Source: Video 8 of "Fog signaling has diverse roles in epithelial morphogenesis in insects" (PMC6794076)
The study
Fog is a secreted ligand known from Drosophila, where it promotes apical cell constriction during gastrulation. The authors knock down Fog pathway genes by RNAi in the beetle Tribolium castaneum, alone or with patterning genes, and film early development.

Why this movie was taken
It shows one living Tribolium embryo with Tc-Toll1 and Tc-fog knocked down together. From earlier work, Toll knockdown removes mesoderm and ventral ectoderm fates, so the dorsal-ventral pattern is lost. The embryo carries a nuclear GFP transgene (nGFP); green marks nuclei, not cell outlines. Single panel, maximum intensity projection of one egg hemisphere, anterior to the left; the other axis is not stated. nGFP embryos were filmed at room temperature on a Zeiss AxioImager with Apotome. The printed clock runs from 0 to 544 min; the frame interval and scale are not given. No control embryo is shown.

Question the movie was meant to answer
When both genes are knocked down, how do the nuclei and tissues rearrange over time, particularly at the posterior end of the egg?

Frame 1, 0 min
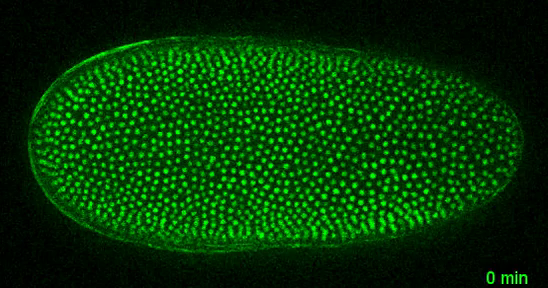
The egg is at the blastoderm stage: a single layer of nuclei lies just beneath its surface, around the yolk. nGFP shows them as round, separate and fairly evenly spaced from pole to pole; the crowding along the margins is mostly the curved surface seen edge-on. I see no boundary between tissues, no fold and no pit at the posterior pole, so large-scale tissue movement has not visibly begun. A nuclear marker cannot tell us whether cell membranes have closed around these nuclei.

In normal Tribolium embryos, anterior and dorsal blastoderm becomes serosa, an extraembryonic cover with large, widely spaced nuclei. The remaining cells condense into the germ rudiment, which folds inward near the posterior pole as amnion and serosa close over it, while ventral mesoderm internalises. Toll signalling tells cells where ventral is. Its knockdown should leave fates arranged mainly along the anterior-posterior axis, probably making posterior folding more symmetrical around the egg's circumference. Fog, by analogy with Drosophila, would activate actomyosin contraction at cell apices and help the sheet bend. The experiment therefore asks whether condensation and posterior infolding still proceed when Fog is reduced without mesoderm complicating the picture. With no control shown, this movie alone cannot assign a defect to either gene.

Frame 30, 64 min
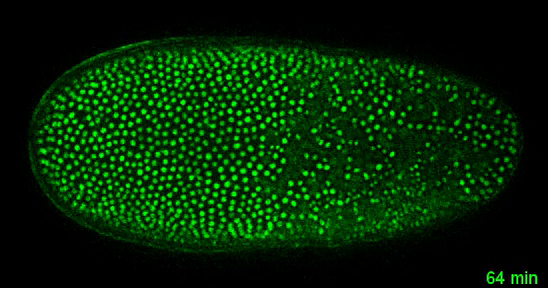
Cells in the posterior half are probably entering a wave of mitosis, while the anterior cells stay in interphase. Little changes until 32 min. By 48 min nuclei have vanished in patches, one along a posterior flank and others near mid-egg, leaving diffuse GFP. That is what a soluble nuclear GFP does when the nuclear envelope breaks down and it spills into the cytoplasm. By 64 min the patches have spread across most of the posterior half, although nuclei near the pole remain distinct. Smaller, closely spaced nuclei now appear in the flank that lost its nuclei first, probably daughters re-importing GFP. Their return argues against cell death or wholesale sinking into the yolk.

In normal Tribolium, prospective serosa stops dividing while germ-rudiment cells divide again, so the fairly straight transverse border at mid-egg probably marks the serosa–germ rudiment boundary. Its orientation fits lost dorsal-ventral pattern. Anterior-posterior fates thus seem to be set; no posterior infolding is visible yet.

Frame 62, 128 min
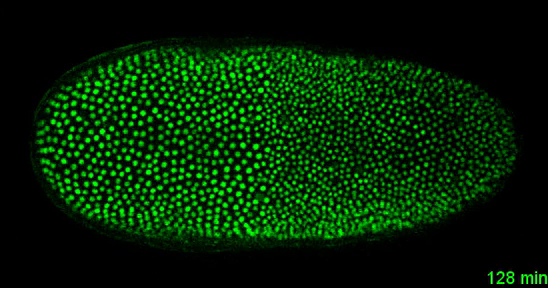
The posterior cells finish their division wave, and the blastoderm now has two distinct cell populations. At 80 min, small, paired or clustered nuclei fill much of the posterior half, and the polar nuclei, spared earlier, are dividing too. By 96 min only isolated diffuse patches remain, mainly along the mid-egg border. By 128 min virtually all have been replaced by small, densely packed nuclei. This confirms the mitosis reading: daughters rebuild their envelopes and re-import nGFP, with no lasting gaps to suggest cell loss.

Anterior nuclei never lost their signal, so they skipped this division and stay larger and more widely spaced, as expected for prospective serosa. The border now lies slightly further forward, largely because cells there divided last rather than because tissue moved.

The straight, transverse border still fits lost dorsal-ventral pattern. Division and this regional difference clearly proceed under the double knockdown, but the posterior pole remains smoothly covered by nuclei, with no pit or fold yet.

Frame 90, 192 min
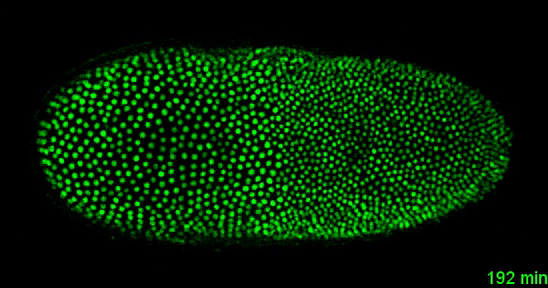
The posterior cells have settled into interphase, and the blastoderm sheet begins to slide toward the posterior pole, with no infolding yet. Their nuclei, tiny just after division, become somewhat larger and brighter as they refill with nGFP, so the size contrast across the border softens. A few faint, diffuse patches along the border persist to about 176 min and are gone by 192 min; these are probably the last cells to divide. No second mitotic wave appears.

The anterior, presumptive serosal nuclei become more widely spaced, especially in the middle of their territory, without visible division or loss. The border stays roughly transverse and moves back by about 4% of the egg's length, mostly after 160 min and accelerating. Nuclei in the anterior quarter hardly move, so the stretch is taken up by serosal cells between them and the border. Serosal cells are probably starting to flatten while the germ rudiment begins to condense posteriorly.

Nuclei look slightly more crowded at the posterior pole, but still cover it without a clear pit. The wild-type nGFP embryo filmed in the same study has a posterior pit roughly 105 minutes after its corresponding division. Here a similar time has passed without one, although different genetic background, view and pace make this only a loose comparison.

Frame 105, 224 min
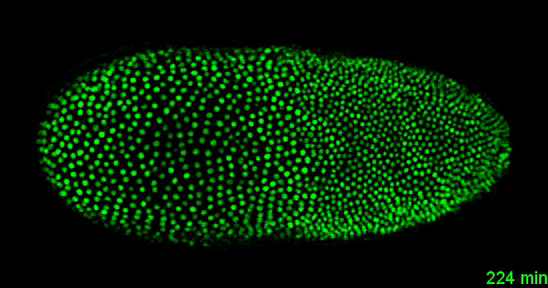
The serosal territory is now clearly expanding as the germ rudiment condenses toward the posterior, strengthening the earlier, tentative reading. Over these 32 minutes the border moves back by roughly a twentieth of the egg's length, progressing through the interval rather than in one jump. Just anterior to it, the larger nuclei draw apart, while the smaller posterior nuclei become more tightly packed, especially along the flanks. I see no new mitotic wave, so division does not readily explain this redistribution; cells are probably changing shape, with serosal cells flattening and germ-rudiment cells becoming taller and narrower. Without a membrane marker, that remains an inference.

The border stays roughly transverse, so the shift is broadly similar across the visible width, consistent with lost dorsal-ventral pattern. Nuclei still cover the posterior pole with no distinct pit, so tissue condensation is under way before any visible infolding. Whether reduced Fog has slowed either process cannot be judged without a control.

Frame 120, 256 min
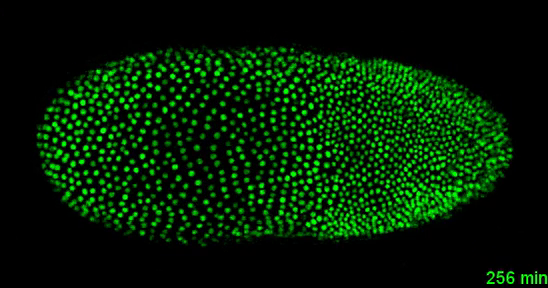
The germ rudiment keeps condensing toward the posterior as the serosal territory expands, but the movement is now slowing. The border retreats by about 4% of the egg's length, with clearly less movement in the second 16 minutes than in the first. The larger serosal nuclei just ahead of it spread further apart. Division cannot explain the shift, because mitosis is still absent until 256 min, when a few small, diffuse patches near the pole may mark the first cells to enter a new round.

Packing within the rudiment is now less even. Nuclei along both posterior flanks and near the pole crowd until they overlap in projection, while those facing us remain a tidy, separate array. Viewing the curved flanks edge-on exaggerates this, but the crowding has increased since 224 min. Cells there are probably becoming columnar, with nuclei settling at different depths, as in a pseudostratified epithelium; confirming that would need membranes or a cross-section. In normal Tribolium, condensation does include a cuboidal-to-columnar change in the embryonic ectoderm (PMC6047830).

The pole's neat rows become more irregular, yet nuclei still cover it without a clear pit. Condensation is thus well advanced under the double knockdown, with infolding still not visible.

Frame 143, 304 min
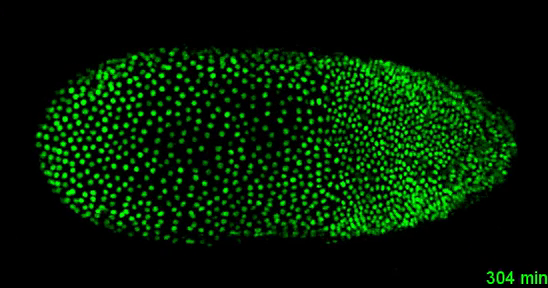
Cells at the posterior pole have probably begun a new round of mitosis, while condensation stalls. By 272 min many nuclei in the polar cap have given way to dim, diffuse GFP, the sign of envelope breakdown seen in the earlier wave. By 288 min small nuclei are again scattered there, but at 304 min the cap is still mottled and dimmer than the tissue ahead of it. Scattered diffuse cells farther forward in the rudiment are probably also dividing.

Nuclei sinking deeper as the pole starts to bend could also dim the cap. Its outline has become rougher and slightly narrower behind the flanks, but I see no distinct pit, so infolding is not yet established.

The border moves back only about another 1% of the egg's length over these 48 minutes. Behind it the tissue flow turns round: between 288 and 304 min nuclei in the posterior rudiment shift slightly forward, while the border still edges back, so the anterior rudiment is squeezed between them and the boundary becomes crisper. Mitotic rounding or a loss of posterior pull could cause this, but nuclei cannot say which.

The serosa next to the border is no longer thinning evenly. Its nuclei draw apart over one half of the visible width but stay closer together over the other, although the border itself remains roughly transverse. Some circumferential difference therefore persists despite the expected loss of dorsal-ventral pattern.

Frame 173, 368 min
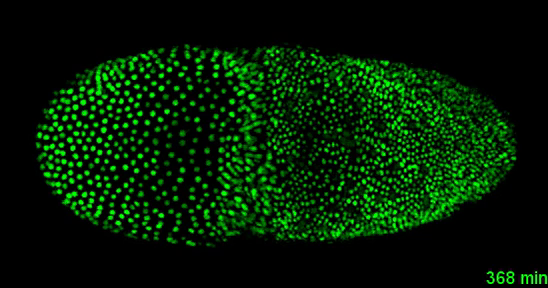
Condensation reverses, first slowly and then abruptly: the germ rudiment spreads forward and the serosal edge is squeezed ahead of it. From 304 to 352 min the posterior rudiment already creeps forward by 2-3% of the egg's length and the border by about 2%. Within the next 16 minutes the border moves a further tenth of the egg's length, to near mid-egg.

The deformation is local. Serosal nuclei in roughly the anterior third of the egg stay in place, while the strip between them and the border shortens to about half its length. Its nuclei, widely spaced before, especially over one half of the width, crowd into a transverse band and many become elongated. The egg outline notches at one end of this band, so the sheet probably buckles there. In the rudiment, movement declines toward the pole, which stays put, so nuclei between draw apart and the posterior rudiment stretches.

Such speed suggests mechanical release rather than growth. In normal Tribolium, the dorsal serosa comes under rising tension as it stretches, and its cells shrink when the tissue is cut (PMC7645651). A strip of stretched serosa could therefore recoil if the rudiment yielded, but pushing by yolk or rudiment would also compress it. Contraction of the whole serosa is unlikely because its anterior part does not move.

Before the jump, diffuse patches scatter through the rudiment and are largely replaced by small nuclei, so division spread forward from the pole. Small nuclei again cover the pole, favouring mitosis over sinking as the cause of its earlier dimming. I see no posterior pit, but without a Toll1-only control this cannot be attributed to reduced Fog.

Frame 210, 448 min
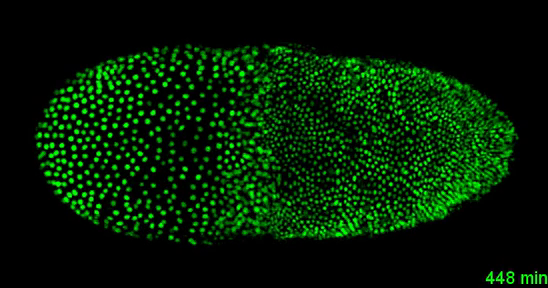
The germ rudiment keeps pressing forward although its border with the serosa stops near mid-egg. The border varies by only about 2% of the egg's length, so the earlier jump was not a passing twitch. Behind it, however, rudiment nuclei creep forward by about another 4% of the egg's length until 432 min and pack more closely toward the border. Serosal nuclei farther forward do not move, so the compressed serosal band acts as a stop.

That band is tightest around 400-416 min. By 448 min it loosens somewhat as the border edges back, its nuclei become rounder and the notch in the outline becomes shallower, so the presumed buckle is probably relaxing. In the same step nuclei in the posterior rudiment also shift slightly backward, the first sign that the forward flow is turning.

Scattered diffuse patches in the rudiment give way to more numerous, small, evenly spaced nuclei, indicating that the division wave has largely finished.

Around the posterior pole, nuclei become more crowded and many look elongated, while the outline of the cap keeps its shape. Cells there are probably becoming taller and more tightly packed, although viewing the curved cap edge-on accentuates this. I still see no pit or serosa advancing over the rudiment. Posterior crowding thus occurs without visible infolding, but linking that to reduced Fog requires a Toll1-only control.

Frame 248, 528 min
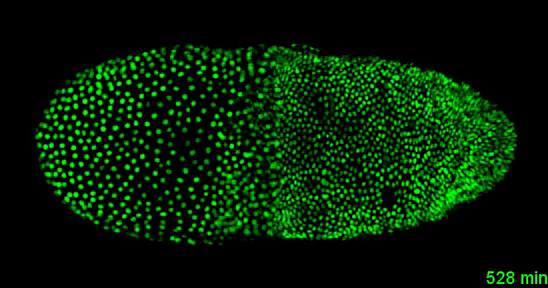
The germ rudiment now rocks back and forth along the egg as a coherent sheet. Between successive time points its middle moves back, forward, back, forward and back again, by roughly 2-3% of the egg's length each time. The border swings less, and serosal nuclei ahead of the compressed band stay still, so the anterior serosa is a fixed end against which the rudiment stretches and bunches. On backward strokes rudiment nuclei crowd just behind the border; on forward strokes to 480 and 512 min the anterior rudiment thins. Direction changes at every 16-minute time point, so the true rhythm may be faster than the movie can show. Contractions of yolk or of the rudiment itself could drive it; a nuclear marker cannot tell.

The posterior cells keep compacting. Crowded nuclei gather around the cap in overlapping layers, and at 528 min they form a dense, curved band reaching both flanks. The outline there scarcely changes, so this is crowding with at most a very shallow buckle, not an established fold. The tip of the pole stays covered by nuclei, with no pit or engulfment.

A small gap is clear in the rudiment by 512 min. By 528 min it has roughly doubled in area and moved back with the surrounding sheet by about 4% of the egg's length. Unlike the mitotic patches it lacks diffuse GFP, suggesting lost or sunken cells, or a local tear.

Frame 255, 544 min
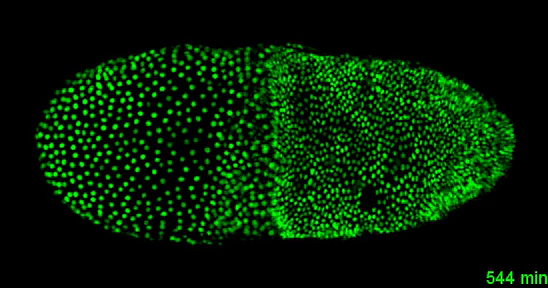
The germ rudiment makes another forward stroke and piles up against the serosa. The gap moves forward by about 4% of the egg's length, undoing its preceding backward move, so this is the next swing of the rocking sheet rather than a lasting advance. The dense flank bands near the pole also shift forward, by less, while the mid-egg border barely moves. Nuclei just behind the border therefore bunch into a crisp transverse ridge. Bunching can thus arise on a forward stroke as well as on the backward ones. The serosal edge probably resists the movement, whether the push comes from rudiment or yolk.

Behind the gap the tissue lengthens, because nuclei near the pole move less than those farther forward, and nuclei across the middle of the cap look less layered. The dense posterior band thus loosens with the stroke and looks like a labile deformation rather than a progressing fold. The gap grows by more than half in area in these 16 minutes, consistent with a tear under tension, although lost or sunken cells remain possible.

The movie ends with division done and the earlier condensation largely undone. The pole is still covered by nuclei, with no visible pit or serosal closure. That is compatible with Fog being needed for infolding, but could also reflect delay or damage; a Toll1-only control is needed.

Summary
The blastoderm is a sheet around yolk that divides into two mechanically coupled tissues: anterior, presumptive serosa and posterior germ rudiment. At 0 min its nuclei are evenly spaced. From 48 to 128 min posterior cells pass through mitosis, diffuse nGFP giving way to small, dense nuclei, while anterior cells skip it. From about 160 min the rudiment slides toward the pole and serosal nuclei behind the anterior quarter spread, probably because serosal cells flatten and rudiment cells become columnar. This is fastest between about 176 and 224 min and stalls by about 300 min. A second division wave starts at the pole by about 272 min and moves forward. From about 288 min the posterior rudiment creeps forward, and between 352 and 368 min the border springs forward by about a tenth of egg length, halving a strip of serosa while the anterior serosa stays still. The border's retreat is thus largely undone. The rudiment presses on until 432 min, then rocks back and forth to the end while nuclei crowd around the pole.

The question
The movie answers the descriptive question partly. Nuclei form a roughly transverse border, condense posteriorly (about 160 to 300 min), then shift forward, most abruptly at 352 to 368 min. At the posterior end they crowd and overlap, forming a dense but labile band (528 min), while the cap's outline scarcely changes. Nuclei cover the pole throughout, and I see no pit, lasting infolding or serosal closure. In the same study's wild-type nGFP embryo a pit appears roughly 105 minutes after the corresponding division; its Tc-fog RNAi embryo shows no such pit. Here none appears in over seven hours. Simple delay is therefore less likely, and a need for Fog in tissue bending fits, but damage or a hidden internal fold remain possible. A nuclear projection of one embryo, without a Toll1-only control, cannot separate the two knockdowns.

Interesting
1. The border jumps forward between 352 and 368 min, after a slow reversal in the rudiment. Only the serosa nearest the border shortens, which argues against contraction of the whole serosa. Recoil of a stretched strip as the rudiment yields, or a push from yolk, could explain it. The movement is certain, its cause speculative. Film membranes and myosin in single and double knockdowns, and cut either side of the border by laser.

2. From about 440 min the rudiment rocks by 2-4% of egg length, reversing at every 16-minute time point, against a still anterior serosa. The alternation is clear; its true period is unresolved because sampling is too slow. Yolk or rudiment contractions are guesses. Film every minute with a myosin marker in tissue and yolk.

3. A gap without diffuse nGFP is clear by 512 min, roughly triples in area by 544 min and rides with the rocking sheet. It could be a tear under tension, or lost or sunken cells. Holes also open late in a Tc-cta RNAi embryo of the same study, so it may not be incidental. Check its recurrence across embryos, using membrane and death markers with optical sections.

